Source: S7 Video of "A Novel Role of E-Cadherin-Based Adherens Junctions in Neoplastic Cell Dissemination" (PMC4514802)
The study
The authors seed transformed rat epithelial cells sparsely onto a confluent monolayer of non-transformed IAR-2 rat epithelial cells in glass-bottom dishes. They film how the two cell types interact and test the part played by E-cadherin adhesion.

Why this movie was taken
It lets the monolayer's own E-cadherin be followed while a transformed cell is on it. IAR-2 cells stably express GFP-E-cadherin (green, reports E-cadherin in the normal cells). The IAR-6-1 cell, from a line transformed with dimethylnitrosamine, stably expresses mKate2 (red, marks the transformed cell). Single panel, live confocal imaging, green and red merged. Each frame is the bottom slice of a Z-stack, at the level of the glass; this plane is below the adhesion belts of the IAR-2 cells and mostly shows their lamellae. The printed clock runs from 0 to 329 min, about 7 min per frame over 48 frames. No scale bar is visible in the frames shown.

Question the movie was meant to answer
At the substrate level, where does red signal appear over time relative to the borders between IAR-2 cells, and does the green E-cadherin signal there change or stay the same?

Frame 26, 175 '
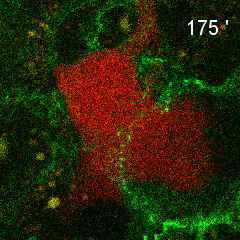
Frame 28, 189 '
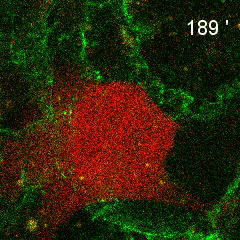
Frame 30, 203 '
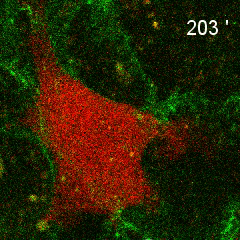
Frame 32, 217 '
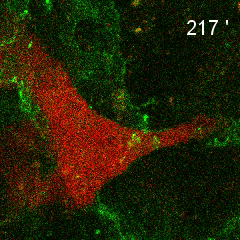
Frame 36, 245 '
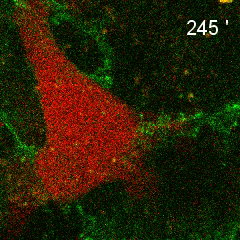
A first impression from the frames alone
Lobes of the invading cell divide around a round IAR-2 zone and then pull back, more than once. A broad dim lobe at 175 min becomes two arms around a round mKate2-free zone at 182 min and has withdrawn to a concave edge by 189 min. At 238 min another dim lobe curves around a round zone on the same side and is mostly gone by 245 min; at 252-266 min processes again flank a smooth dark arc there. The sheet shifts, so it is not certain that this is one feature. The IAR-2 underside may not be equally penetrable: a nucleus pressed low, a strongly adherent patch or a stiff basal region could be an obstacle that splits and repels the front, giving the invader its concave shape without only actomyosin tension.

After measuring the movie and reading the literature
Invading cell's lobes fork around a round gap
In one movie, a transformed cell spreading on the glass beneath a normal cell sheet twice put out two arms around a rounded empty zone about 8-11 micrometres wide and lost most of that front within one or two frames, but nothing shows whether the zone was an obstacle or just a gap between ordinary protrusions.

What is untested comes first. Whether an obstacle under the normal cell splits the invader needs labelled nuclei, adhesion or close-contact imaging and a steady reference. The movies have none of these. The one available test, whether the avoided zone stays in place, was run and is inconclusive.

What is seen: 2 fork-and-withdraw events in one cell of one movie. At 175 min a dim lobe extends to the right. At 182 min two arms flank a rounded red-free zone about 41 px, roughly 8 um, across, with red in about 89% of directions. Red area on that side falls from 6887 to 2748 to 268 px over two frames. At 238 min a thin lobe curves around a larger zone and is mostly gone at 245 min, with little drift and similar sharpness and mean red. A third bay is flanked at 252-259 min and nearly straight by 266 min. Neither zone is a proven closed ring.

For an obstacle: after drift correction the first lobe stops near the later zone's edge (0-15% overlap; 33% uncorrected), and a circle fixed on the first zone is mostly red-free in most frames. Against it: that circle is 44% covered at 238 min, and 22-31% in two later frames. Registration is weak (r 0.35-0.60), so neither side is firm. The green reporter is dark across the normal cell's interior and marks no special patch.

Two comparisons favour ordinary protrusion dynamics. Bays occur in all four quadrants of this cell (21, 22, 28, 19) and, by eye, on bare glass, although no forked gap was seen on bare glass in sampled frames. In S5, 1 of 1 other substrate-plane invasion movie, two lobes enclose a hole at 430 min that opens by 470-475 min. The invader covered that site before and afterwards, so it was not permanently impenetrable. However, the S5 hole lies over a dimly labelled area, perhaps a gap, which weakens the comparison.

I therefore put ordinary forking and retraction at about 60% and an obstacle at about 25%; tension as the cause of rounding is inference. The source text and Figs 4-6 do not report the behaviour, and the S7 figure stops before the first fork. Leukocyte avoidance of endothelial nuclei or focal adhesions is known. All that would be new is the epithelial setting.

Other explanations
1) An IAR-2 obstacle (low nucleus, close-contact or strongly adherent patch). About 25%. For: zone size could fit a nucleus (general knowledge); the lobe stops near the zone; two events under apparently one IAR-2 cell; precedents under endothelium. Against: no constant site shown; green is dark across that cell's interior and marks no particular patch; the S5 hole site was penetrable, with the S5 caveat given above.
2) Focus, drift or display artefact. About 6%. For: frame shifts up to about 20 px; focus not controlled; thin dim arms can leave the slice. Against: small drift and similar sharpness and mean red at 238->245 min. This control is weaker for 182->189 min.
3) Vacuole or nucleus of the transformed cell. About 4%. For: S6 shows a round GFP-free body in an IAR-6-1 cell. Against: the zones lie beyond the main body, at background red, and become open bays.
Other causes: about 5%.

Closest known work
Nearest: PMC4800500 (passages opened). T cells on endothelium mostly avoid crossing nuclei; nuclear stiffness changes migration on and beneath the layer. Same: the partner cell's nucleus as a mechanical cue. Differs: leukocytes on endothelium, nuclei labelled and perturbed.
PMC8167051 (passages opened): neutrophils beneath endothelium navigate around focal adhesions and deform; few crawl beneath nuclei. Same: underside obstacles. Differs: fast leukocytes, adhesions imaged.
PMC4183660 (passages opened): cancer cells displace endothelial cells and spread between, not under, them; no forking around gaps in the passages read.
Abstract only: PMC5810271 (endothelial focal adhesions and T-cell subendothelial crawling), PMC10150694 and PMC12757058 (fronts split by obstacles or junctions, competing protrusions), PMC8391736 (invaginated actin arcs and myosin II).
Left as new: only the setting, a transformed epithelial cell beneath a normal epithelial sheet, with the obstacle untested.

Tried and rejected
Closed-hole search: no closed hole at 182 or 238 min, since both gaps open to background or the image edge; a hole search of the same kind did find the S5 hole. Registration to test a fixed site: too weak to decide. Green inside the zone against the lobe footprint (19 vs 30 at 168 min): this went in the obstacle's favour on its face but is uninformative, because the footprint includes bright borders. Best-enclosed-circle fit: used for 182 min only; in most other frames, including 238 min, it locked onto tiny notches.

